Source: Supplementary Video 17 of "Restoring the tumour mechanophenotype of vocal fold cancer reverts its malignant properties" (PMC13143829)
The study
The authors compare patient-derived vocal fold cancer cell lines from an early (T1) and an advanced (T3) tumour with non-cancerous human keratinocytes (HaCaT), and test how cell-matrix and cell-cell adhesion and mechanical stimuli affect them.

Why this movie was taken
It is one of a set in which sparse cell colonies of each line are filmed while an adhesion receptor is blocked. Here the cells are T1 cancer cells (UT-SCC-11, human glottic larynx) on plastic coated with collagen I and fibronectin. Antibody DECMA-1 against E-cadherin, a cell-cell adhesion protein, is added to the growth medium at 17 h. Single greyscale, label-free panel; no fluorescent marker. Incucyte S3, ×20. The caption says every 60 min for 23 h, but the file has about 47 distinct frames, so the interval may be nearer 30 min. No clock or scale bar is visible in the frames supplied, and the addition is not marked in them.

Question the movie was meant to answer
How do T1 cells in small colonies behave before and after the E-cadherin antibody is added, in their contacts, shape and movement?

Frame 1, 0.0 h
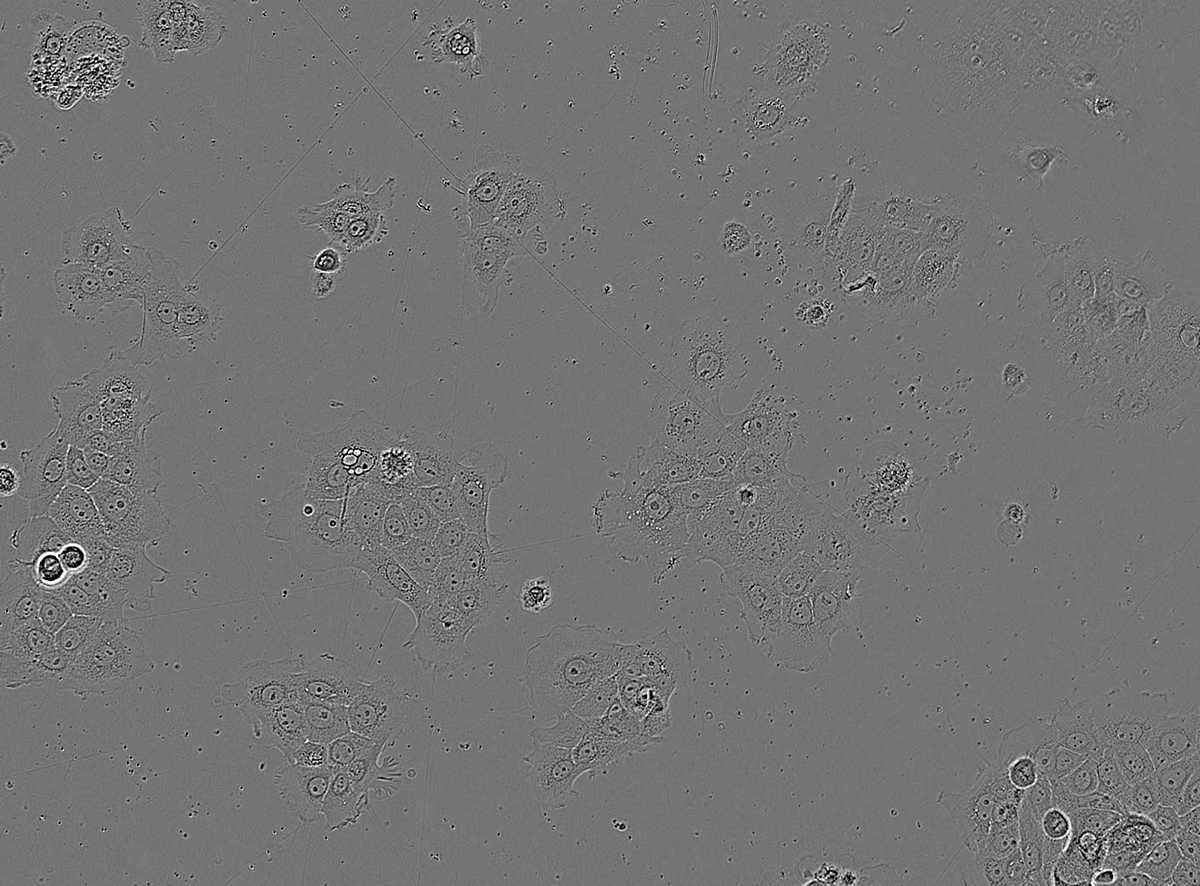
These T1 vocal fold cancer cells still behave as an epithelium, holding together in separate islands of a few to a few dozen cells, with some single cells between them. In epithelia generally, E-cadherin on neighbouring cells binds across the contact and couples through catenins to actin, while integrins grip matrix such as the collagen I and fibronectin supplied here. Colony shape and movement depend on the balance between these two adhesions and actomyosin tension. DECMA-1 binds the outer part of E-cadherin, so adding it at 17 h asks how much cohesion depends on that receptor when matrix adhesion is not directly targeted.

This frame precedes the antibody and serves as the baseline. Interior cells are compact and polygonal, meeting along thin, continuous borders, which fits intact junctions, though label-free contrast cannot show E-cadherin itself. Rim cells spread wide, thin lamellae onto the matrix, some with ruffled or spiky edges, so they are well attached and probably exploring free space. Concave margins between protrusions suggest contractile tension along the edge. In the left-hand colony, two adjacent rounded cells may be daughters of a recent division, or cells that are detaching; later frames should tell. A few granular or vacuolated cells look stressed or dying, so some damage exists before treatment.

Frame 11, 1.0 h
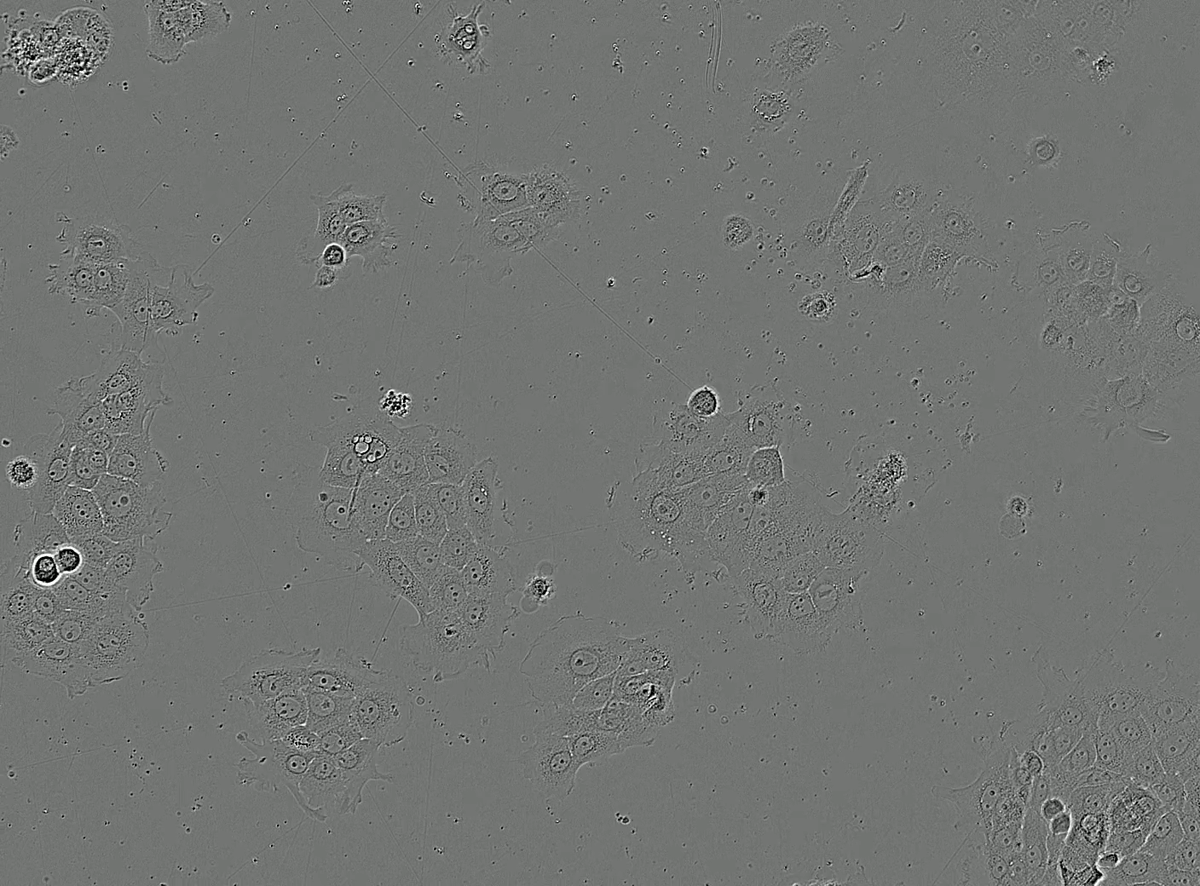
The colonies stay cohesive while their edges remodel quickly, so before treatment the T1 cells combine stable contacts with active protrusion. In the left and central islands most interior cells keep the same neighbours and thin, continuous borders, whereas rim lamellae extend, ruffle and retract within the hour. This probably reflects actin-driven protrusion and integrin adhesion turnover, with junctions holding the cells together.

Division also appears to continue. In the lower-right colony, two rounded cells seem to have given way to pairs of smaller cells, while a spread cell at the top of the large central island has rounded up against its neighbours, probably entering mitosis. An isolated spiky cell at upper right has also rounded, either for mitosis or because it is losing adhesion.

The rounded pair in the left colony has not flattened, which weakens the recent-division reading without excluding it. A granular body beside the vacuolated cell has shifted off its colony, so it was loosely attached and is probably dying.

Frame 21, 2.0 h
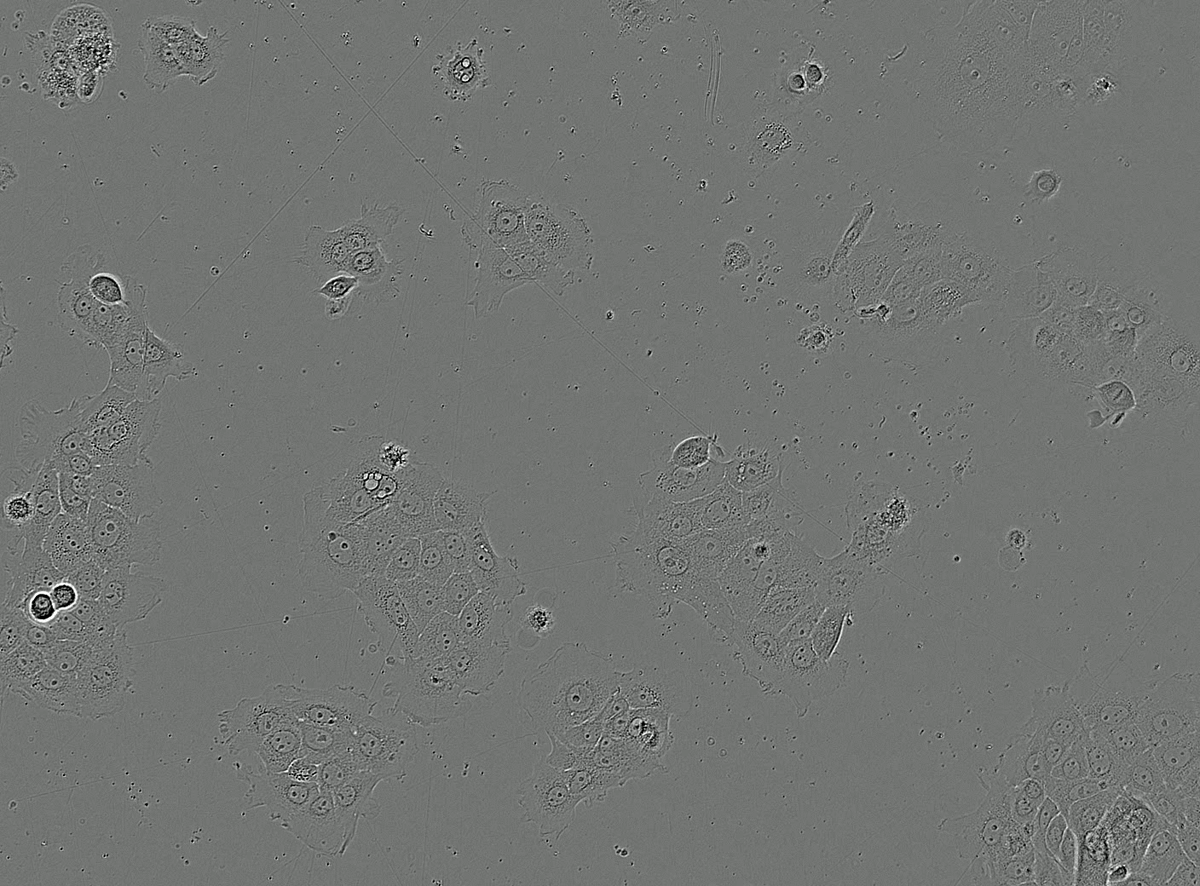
The T1 islands stay cohesive while individual cells repeatedly contract and re-spread, so shape turnover is high well before the antibody. The whole field has shifted, so I judge movement only against neighbours. In the central island, the dense, angular interior cell has flattened back into the sheet, probably as a pulse of actomyosin tension eased. A cell on the lower rim is different: at 1.0 h it carried a bar across its cleared centre, like a metaphase plate, and it has now thickened and drawn in from the rim without losing its neighbours. It is therefore more likely dividing than simply contracting.

The rounded cell atop that island is now oval and spiky-edged, with no daughters visible, so its mitosis reading stays open. A cell in the upper-left colony has newly rounded up and may be entering mitosis. A formerly spread single cell has become two small round bodies, either daughters or a dying cell's fragments. In the lower-right colony, the small rounded cells have flattened and elongated, consistent with post-mitotic spreading.

The rounded pair remains unspread. The granular body now abuts the vacuolated cell again, so its earlier displacement was not lasting detachment.

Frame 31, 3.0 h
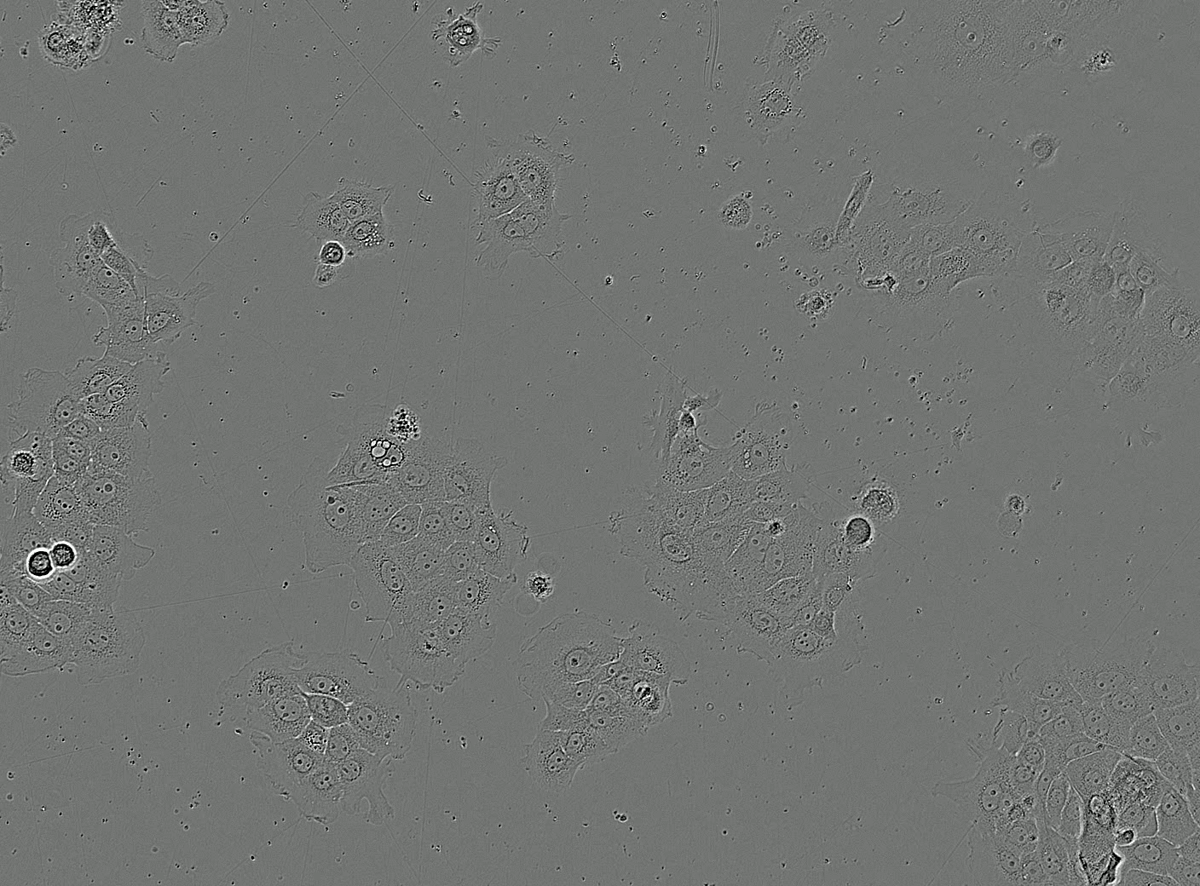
The T1 cells keep dividing and remodelling without breaking up their islands. In the upper-left colony, the cell that had rounded by 2.0 h is replaced by two narrow, adjacent cells lying along their neighbours. On the central island's lower rim, the thickened cell has likewise given way to two small cells with separate nuclei. Both sequences strongly support mitosis, with daughters flattening back into the group, so contacts seem to tolerate the shape change of division.

The two small round bodies at upper right have given way to spread, granular cell material, so they were more likely daughters or a cell re-spreading than a dying cell's fragments. The spiky cell atop the central island has also thrown out a ragged lamella, probably as matrix adhesion re-formed; its compact bodies could be two daughters, though its fate is unclear.

On that island's right side, a broad granular cell has retracted into a ball and a second rounded cell has appeared beside it; mitosis or loss of adhesion could explain either. The left colony's rounded pair remains unspread, making recent division still less likely. Junctional borders elsewhere persist.

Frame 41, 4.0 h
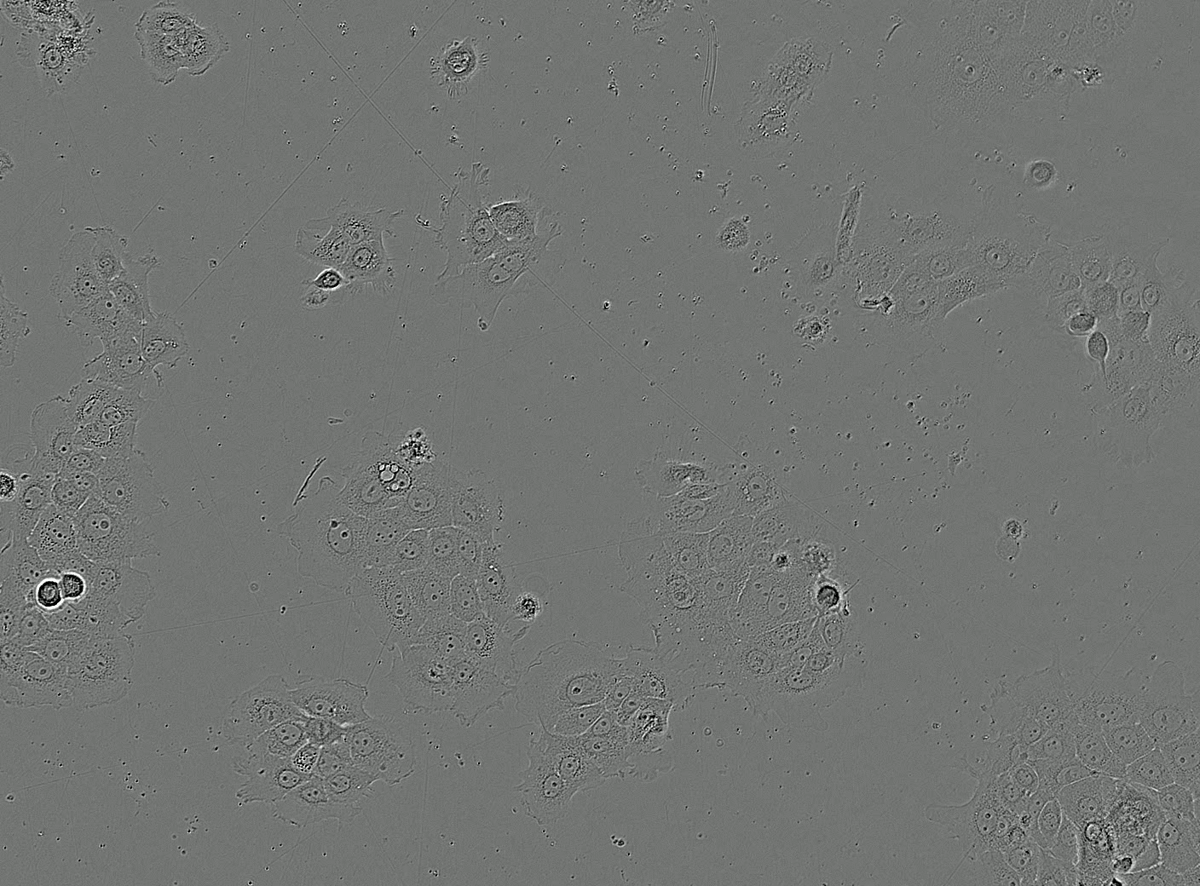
The T1 islands keep their cohesion while rim cells redirect their protrusions, and some contracted cells regain contact with matrix and neighbours. The ragged cell atop the central island now lies flattened along its margin, and a small extra cell has appeared between it and the neighbour below. Division followed by re-spreading therefore fits better than a single reversible contraction, though the upper cell's granular, elongated body is not fully normal. The rounded cell beneath the small triangular colony is angular again with short pointed processes, as at 2.0 h, so its grip on matrix seems to come and go.

The four-cell group beside it has stretched into long, tapered shapes, yet its cells remain joined, so contacts withstand the pulling. In the left-central colony, the large rim cell has shifted its lamella upward while keeping its interior neighbours.

Beside the central island, the two rounded cells now lie closer in, against or over its edge, so they have not dispersed. In the right-hand colony, two compact cells have newly appeared, one tailed; division or contraction could explain them. The left colony's rounded pair is still unspread.

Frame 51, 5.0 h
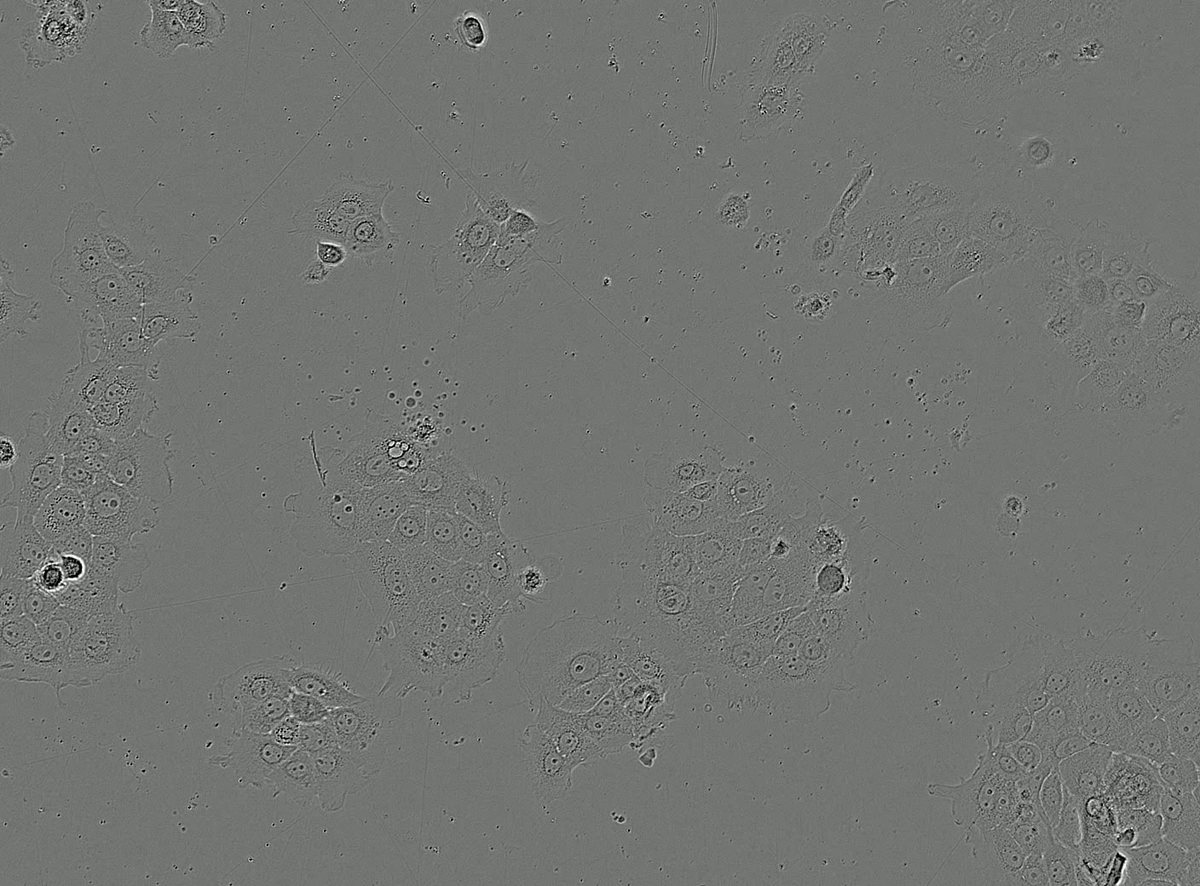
Several contracted T1 cells regain their grip on matrix this hour, so rounding is often followed by re-spreading and does not break up the islands. Atop the central island, the once-ragged cell now has a clear nucleus in a flat body, and the small cell beneath it has its own nucleus and a bright border. This strengthens division with re-spreading of both daughters. In the right-hand colony, the two compact cells have largely merged into the flat sheet. The left colony's long-rounded pair has begun to change: one cell has grown a fringe of fine processes while the other stays smooth and pressed against it. The fringe could mean spreading at last or early breakdown of a poorly attached cell.

Elsewhere cells contract. The isolated spiky cell at the top has pulled in to a smooth oval, either for mitosis or as adhesion weakens, and one member of the four-cell group has become compact while its neighbours stay joined to it. Round vesicles now lie around the granular body beside the vacuolated cell, which supports death by blebbing and fragmentation, still before any antibody.

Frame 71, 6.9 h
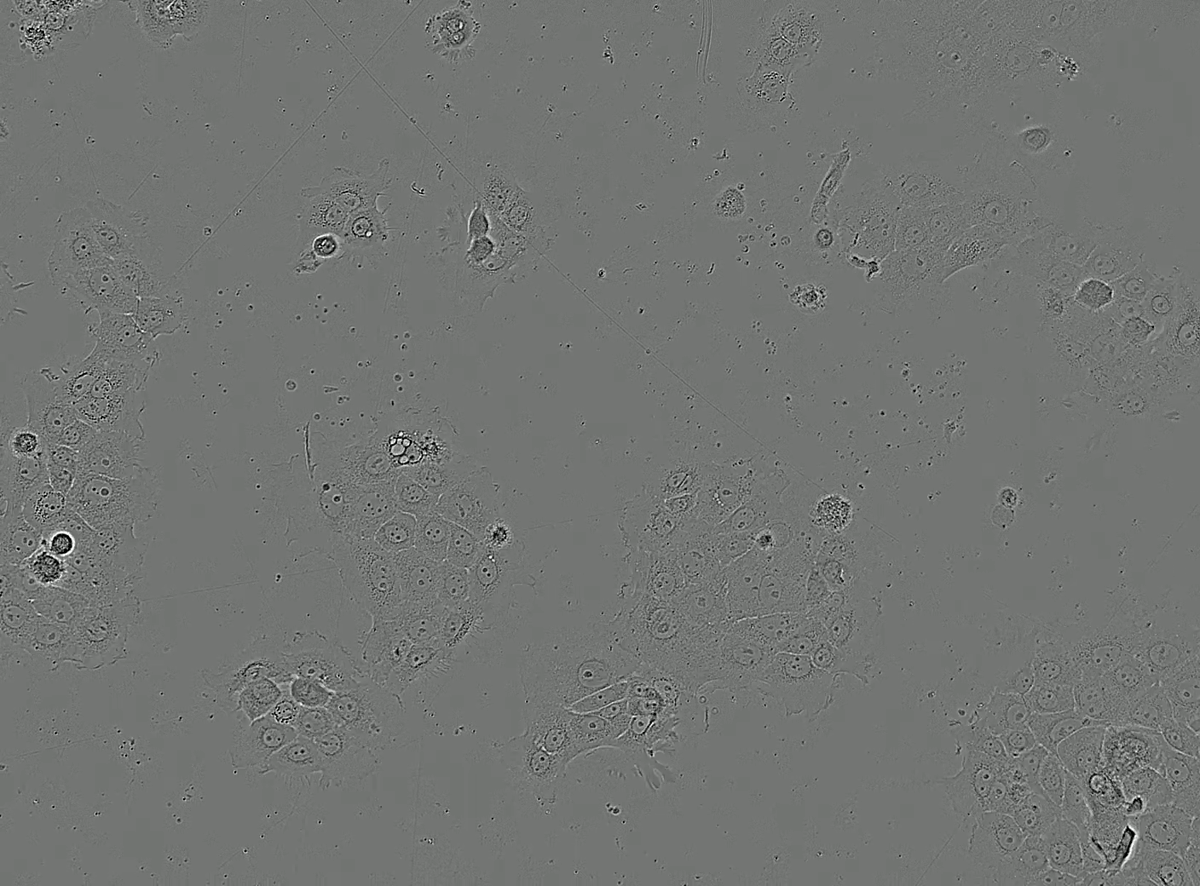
The T1 cells continue to divide and contract without breaking up their islands, and this interval settles some earlier rounded cells. On the right side of the central island, the smooth ball pinched into two dark bodies by 5.9 h, and flatter cells with visible nuclei now occupy that site. This supports mitosis and re-spreading within about an hour, whereas its granular neighbour stays rounded. In the four-cell group, a rim cell had become a thick oval by 5.9 h and is now two compact, touching bodies, so it too has probably divided while joined to its neighbours; the cell that was compact at 5.0 h has flattened. The isolated cell at the top is ragged and spread again as a single body, which favours reversible contraction over division.

In the small lower-left island, a second cell has thickened beside the first, with contacts kept. In the right-hand colony, a cell has newly rounded, possibly for mitosis.

The left colony's pair has parted in fate: the upper cell is still a smooth ball, while the lower has become larger, granular and ragged. That is more like degeneration than spreading, and again precedes the antibody.

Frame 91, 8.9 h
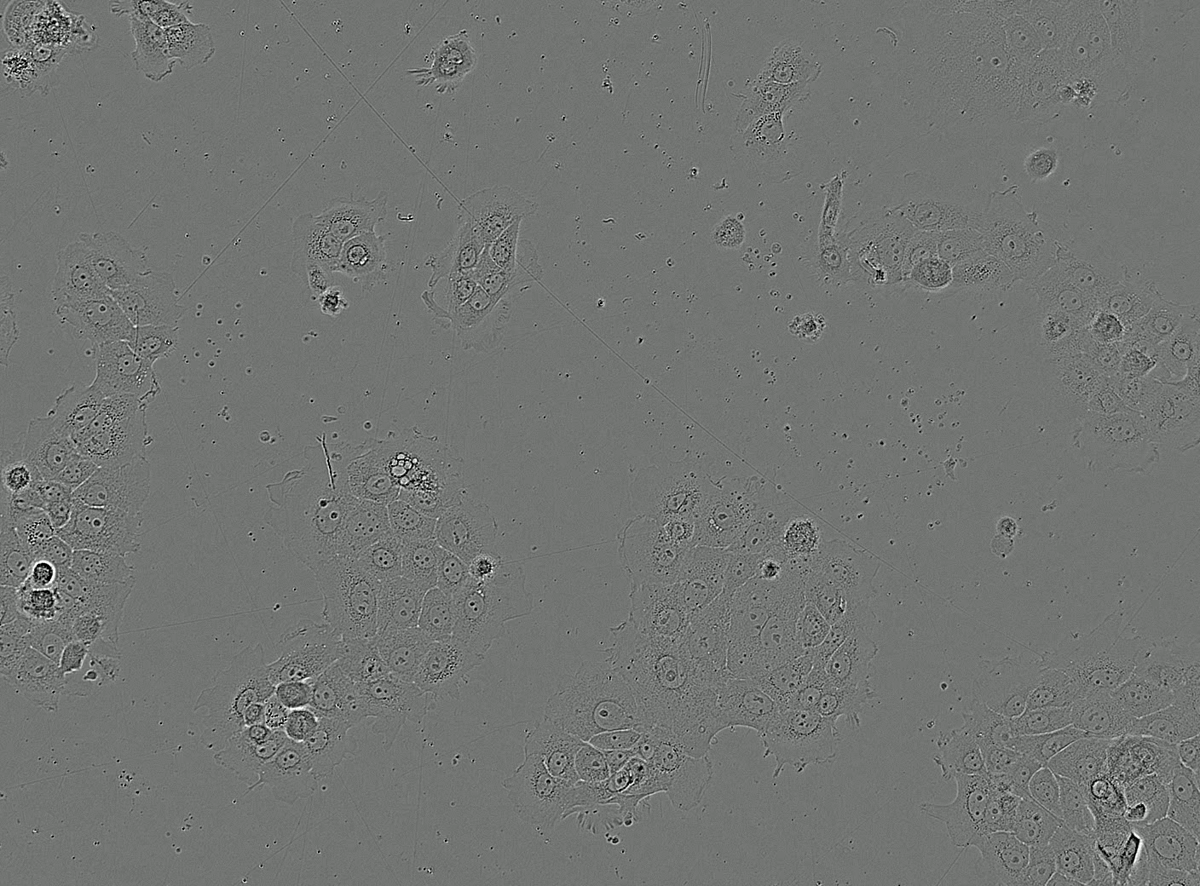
The T1 islands stay cohesive through further division and begin to fuse, but one rounded cell is lost before any antibody. In the small lower-left island, one thickened cell is replaced by two compact bodies at 7.9 h, which then begin flattening beside their neighbours, supporting mitosis. A second thickened cell persists and another has appeared beside it. The four-cell group's two compact bodies have flattened by 7.9 h, leaving about six polygonal cells with clear borders, so division has enlarged this group. At the left colony's lower rim, one flat cell at 7.9 h has become two thick cells beside small vesicles, which fits a recent division better than early death.

Neighbouring islands also meet: the lower-left island now borders the left-central colony without a gap, as expected when epithelial lamellae touch and form contacts rather than retreat.

The rounded cell under the triangular colony shrank, then became a detached granular cluster, probably by apoptosis, so my 4.0 h hint of regained grip did not last. In the left colony, the granular member of the old pair has broken up into coarse material beside the smooth one. The right-hand colony's rounded cell remains undivided, which weakens the mitosis reading.

